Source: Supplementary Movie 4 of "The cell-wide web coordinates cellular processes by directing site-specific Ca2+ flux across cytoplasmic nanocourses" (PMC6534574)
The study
The authors load smooth muscle cells, freshly isolated from rat pulmonary arteries, with a calcium indicator and use deconvolved confocal imaging to ask how calcium signals are arranged in different parts of the cell. They use the word "nanocourse" for a narrow strip of cytoplasm, a few hundred nanometres wide.

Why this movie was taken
It is one of a set of close-ups of different cell regions in cells at rest, with no stimulating drug described. This one shows a nuclear nanocourse, a strip of cytoplasm lying within the boundary of the nucleus. The indicator is Fluo-4; pseudocolour shows its relative intensity in arbitrary units, apparently from black and blue (low) through purple and red to orange (high). The display threshold was set separately for each region. Single small panel, 13 frames, with no clock, label or scale bar visible in the frames supplied. The paper gives sampling of about 0.5 Hz (roughly 2 s per frame) at 22 °C and an estimated lateral resolution of about 230 nm; the movie's own frame interval and scale are not stated.

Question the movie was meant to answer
In a resting cell, how is the Fluo-4 signal distributed along this strip, and does it change in place or intensity over time?

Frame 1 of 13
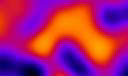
Within this resting pulmonary artery smooth muscle cell, Fluo-4 reports calcium in a strip of cytoplasm lying inside the boundary of the nucleus. In this cell type, work from one laboratory places such strips in invaginations of the nuclear envelope, whose outer membrane is continuous with the sarcoplasmic reticulum (SR) and carries ryanodine receptor 1 (RyR1) to release calcium and SERCA1 to return it (PMC7587525). The low pocket inside the bend is then probably nucleoplasm. Resting calcium there reportedly does not spread from the strips into the nucleoplasm, so any effect on chromatin would have to act at the envelope. No membrane, channel or nucleus is labelled here, so this arrangement is inferred.

The strip already carries a strong signal with no stimulus described, which suggests standing basal leak through RyR1 balanced by uptake. Fluo-4 is high along one continuous, bent band, slightly higher toward its two ends, and drops steeply into the pocket. A separate high region lies beyond one end, across an intermediate zone. These steep borders fit confinement, but uneven dye, deconvolution and the region-specific threshold could sharpen them, Fluo-4 may fluoresce differently in nucleoplasm, and a single wavelength gives no absolute concentration. One frame cannot separate a steady gradient from a passing release event.

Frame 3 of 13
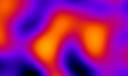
The strip keeps its bent course while the calcium signal within it redistributes, which argues against a fixed gradient. Fluo-4 first fell in both arms and along the outer margin of the crest, leaving one peak on the crest's far side. Now both arms have regained their peaks, the far one nearer the crest than before, and the crest between that peak and the near side has dipped. The pocket stays low, so the signal is still restricted to much the same path. The near arm now also fills toward a weaker strand that leads away between two low pockets, so the strip may be one branch of a network.

If frames are about 2 s apart, calcium could diffuse along so short a strip many times between them, so these peaks need not be one travelling wave, and peaks that stand in a single frame would need continuing local release or an uneven dye path. More probably, sites along the envelope leak at different times while SERCA and buffers limit each rise. The region beyond one end also faded and recovered, so fluctuation is not unique to this strip. Photon noise sharpened by deconvolution, or slight focus or membrane movement, could produce similar changes; three frames cannot exclude them.

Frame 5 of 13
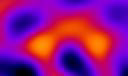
The strip keeps calcium high at two places, one in each arm, while the level between them varies. The near arm's Fluo-4 peak dimmed by about 15% in one frame and then largely recovered; the far arm's peak dimmed by only about 6% and has stayed there. The crest's near side fell and has refilled partly, while its earlier gap on the far side has filled beyond its former level, restoring a continuous arch. Both peaks lie slightly farther out along their arms than before. Recurrence near the same places suits clusters of release channels along the nuclear envelope, with SERCA and buffers limiting spread, but a wider or more dye-rich stretch of strip would also look persistently bright.

The region beyond one end kept fading as the near arm recovered, so a uniform change in illumination or dye cannot explain this step; the two compartments are probably at least partly independent. The pocket's tip darkened and then brightened again as the near arm and crest did so, as blur from the neighbouring strip could produce. These swings are no larger than earlier flicker, so noise or slight movement remains possible.

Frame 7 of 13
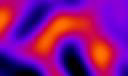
The strip's calcium is being redistributed again, and the weak link has moved from one side of the crest to the other. Fluo-4 first rose at the crest while its connection to the near arm, the one nearer the outside region, thinned. That connection has now filled into a continuous ridge, but the near arm's own peak has lost about a sixth of its brightness over the two frames and merged into it, so the ridge is highest at the crest's near shoulder. The crest's other shoulder has faded and left the far arm's peak isolated. This suits several release sites along the nuclear envelope whose balance with SERCA uptake keeps changing, rather than two dominant ones.

The far arm's peak also shifted outward along its arm, by roughly half its own width, which weakens my earlier case for fixed release clusters. Neighbouring sites taking over could cause this, but so could movement of the envelope or noise reshaped by deconvolution. The pocket stays low, so confinement persists. The region beyond the near arm brightened mainly in the first of these two steps, as both arms dimmed, again suggesting partly independent regulation.

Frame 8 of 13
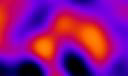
The strip's calcium balance flips again: the weak link returns to the near side of the crest, while the far arm reconnects to the crest. Fluo-4 dims along the ridge between crest and near arm, leaving a brighter, compact peak in that arm. The far arm's peak lengthens and moves back toward the crest, filling the shoulder that had faded. Release probably now exceeds SERCA uptake at that shoulder, and the reverse holds on the near side, though neither is measured directly.

The far peak's reversal argues against steady outward drift of the envelope. The near peak barely moved, so a shift of the whole cell cannot explain the change; local bending or noise reshaped by deconvolution still could.

The pocket's core stays low. Its tip brightens again, but only to about the level it had before the last dark frame, so this need not be calcium leaking from the strip; blur from the refilled far shoulder would do it. The outside region's peak dims while the zone between it and the near arm rises modestly, which could be spread between compartments or simply blur.

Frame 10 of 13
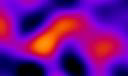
The strip loses its elevated calcium mainly at the shoulder between crest and far arm, while the near arm stays high and rejoins the crest. Far-arm Fluo-4 first dims modestly into an even ridge with the crest; in the next frame the shoulder drops by about a third, leaving a weak, isolated peak farther out along the arm, whose outer edge changes little. The same shoulder emptied three frames earlier, so this stretch empties repeatedly. Probably release there slowed or stopped, and SERCA, buffers and diffusion cleared the remainder, which is plausible within roughly 2 s.

The near peak holds its place and brightens slightly, so bleaching or a whole-cell shift cannot explain the loss; the far arm bending out of focus could, particularly as its residual peak is displaced. The near link refills in the same frame as the shoulder empties. Local release there would do this, and so would transfer through the crest, which diffusion could complete well within a frame; a tilt of the strip would also brighten one side as it dimmed the other.

The region outside dims and its peak partly recovers, while much of the intervening zone darkens, weakening my suggestion of spread between compartments.

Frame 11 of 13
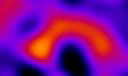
The strip becomes a continuous arch again as calcium returns to the shoulder between crest and far arm, though only partly. Fluo-4 refills that shoulder to below its level before the drop, and the arm's weak peak brightens slightly, almost in place. Release there probably outpaces SERCA uptake again, without any described stimulus. The drop therefore looks like a brief pause rather than complete loss, though the arm tilting out of focus and back would look similar.

The near peak stays the brightest but shrinks and shifts slightly outward, while the crest evens out. Calcium from the near arm could have spread through the crest, but the far arm's separate peak favours added local release. The pocket does not fill as the strip does: its darkest part widens by about a third and extends up to the tip. Spill from the strip would have done the opposite, so confinement holds, although a sharper focus or the changing balance after deconvolution could also deepen the pocket.

The region outside loses its compact peak to weaker, broader signal, and the low zone flanking the near arm and crest partly fills. Its bridge to the near arm fades, giving little sign of direct transfer; diffusion, shifting focus or noise could explain that spread.

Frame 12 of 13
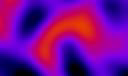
The strip loses calcium from both arms while the crest largely holds its level, so the strongest Fluo-4 now lies at the shoulder between crest and far arm. The near arm's bright peak falls by about a quarter to a weak maximum within one frame, the strip's sharpest loss at that site, and the far arm's separate peak disappears. Release in both arms has probably dropped below removal by SERCA, buffers and diffusion, while release near the crest roughly keeps pace. Signal also extends beyond the outer face of the crest's far side, so some calcium, or the strip itself, may have moved there.

The far arm's recovery was therefore as brief as its earlier loss. The two arms fell together this time, so they are not always independent. The low zone beside the near arm deepens, but weak signal spreads beyond the far arm and into the pocket's tip, which argues against uniform dimming. Both arms' outer edges draw inward, in opposite directions, so a whole-cell shift cannot explain it; envelope bending, a focus change or noise reshaped by deconvolution could.

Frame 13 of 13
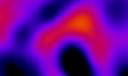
The strip's elevated calcium contracts to one site, the shoulder between crest and far arm, where release probably still matches or exceeds SERCA uptake. Fluo-4 there stays about as bright, while the near arm dims further and its weak maximum retreats toward the crest. The near side of the crest dims too, so the last note's view that release sustains the crest holds only for its far side. The far arm, by contrast, regains a little signal farther along its length as the weak spread beyond it retreats. These opposite changes argue against bleaching as the cause of this step, though envelope movement, focus or noise reshaped by deconvolution could contribute.

The pocket darkens and widens again right up to its tip, reversing the last frame's partial fill. It has opened and closed before, so this is probably fluctuation on top of a general dimming, and less spill from the strip and refocusing both remain possible. Across the movie the strip keeps its bent course while its peaks wax, wane and shift within it, without a clear travelling wave. That fits confined, local release: RyR1, the type reported in these strips, responds only weakly to calcium itself and so would spread release poorly (PMC7587525). The strip also ends about a third dimmer, but the whole field dims by a similar amount, so that trend may be bleaching or dye loss rather than falling calcium. These frames identify neither the channels nor the pumps.

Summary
In this resting smooth muscle cell, Fluo-4 reports calcium in a bent strip within the nuclear boundary. In this cell type such strips have been reported to lie in nuclear-envelope invaginations, where RyR1 feeds a narrow cleft and SERCA1, buffers and diffusion clear it (PMC7587525); none of this machinery is labelled here.

Assuming 2 s per frame, the strip began as a broad, high arch. By about 4 s (frame 3) two peaks stood in its arms with a gap in the far side of the crest, and by 8 s (frame 5) the arch was continuous again. The weak link then changed sides repeatedly: far side of the crest at 12 s (frame 7), near side at 14 s (frame 8), and far side again by 18 s (frame 10), where the shoulder lost about a third of its signal and partly refilled by 20 s (frame 11). Both arms weakened together by 22 s, leaving the main peak at the far shoulder of the crest at 24 s (frame 13). The pocket, probably nucleoplasm, stayed low throughout. The strip ended about a third dimmer than it began, but so did the field as a whole.

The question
The movie answers this partly. Fluo-4 is unevenly distributed: it is high along the bent strip, with local peaks, and low in the pocket. The pattern changes in place and intensity: arm peaks dominate in frames 3 and 5, the near link is weak in frame 8, the far shoulder is empty in frame 10, and that shoulder dominates in frame 13. The arch's course persists, and no travelling wave is evident, although 2 s sampling could miss one. In this cell type, resting hotspots of this kind are reported to fluctuate without leaving their strip, to weaken after SERCA inhibition and to stop after ryanodine-receptor block (PMC7587525), which makes local RyR leak the likeliest source. In this strip alone it remains unclear how much of the change is calcium: after the general decline is removed, each place along it varies by only about 7–11%, and noise reshaped by deconvolution, focus or membrane movement could contribute. The steady net dimming is best read as bleaching or dye loss until shown otherwise, since close-ups of other cell regions also dim early in their recordings. Absolute concentration is unresolved.

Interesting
1. The near link and the far shoulder of the crest tend to see-saw (frames 7, 8, 10 and 11), while the two arms more often rise and fall together. Separate release clusters drawing on a shared store could do this, but so could tilting of the strip through the focal plane. Thirteen frames make both tendencies marginal, so my confidence is low. Faster imaging with an envelope marker and a calcium-insensitive dye, before and after ryanodine-receptor block, would separate them.

2. The pocket darkens and refills by turns (its tip is dark in frames 4, 7, 9, 11 and 13 and brighter in frames 5, 6, 8 and 12), on top of a slow decline. It does not simply fill when the strip does: in frame 11 the strip became continuous as the pocket deepened. This fits little spill into nucleoplasm, but its core sits at the bottom of the display range, so small calcium changes there would be hidden. My confidence is low to moderate. Ratiometric recording with a nuclear label and z-stacks would test it.

3. Arm peaks recur near similar places but also shift by up to half a peak width (frames 1, 3, 5, 7 and 8). Neighbouring channel clusters could alternate, or wider, dye-rich stretches could look persistently bright. My confidence is low to moderate. Mapping peak positions over many frames against labelled RyR1, with calcium-clamped cells as a noise control, would distinguish them. At 0.5 Hz, events lasting a fraction of a second would be seen only as isolated flickers, so the apparent rhythm of the peaks should not be trusted.

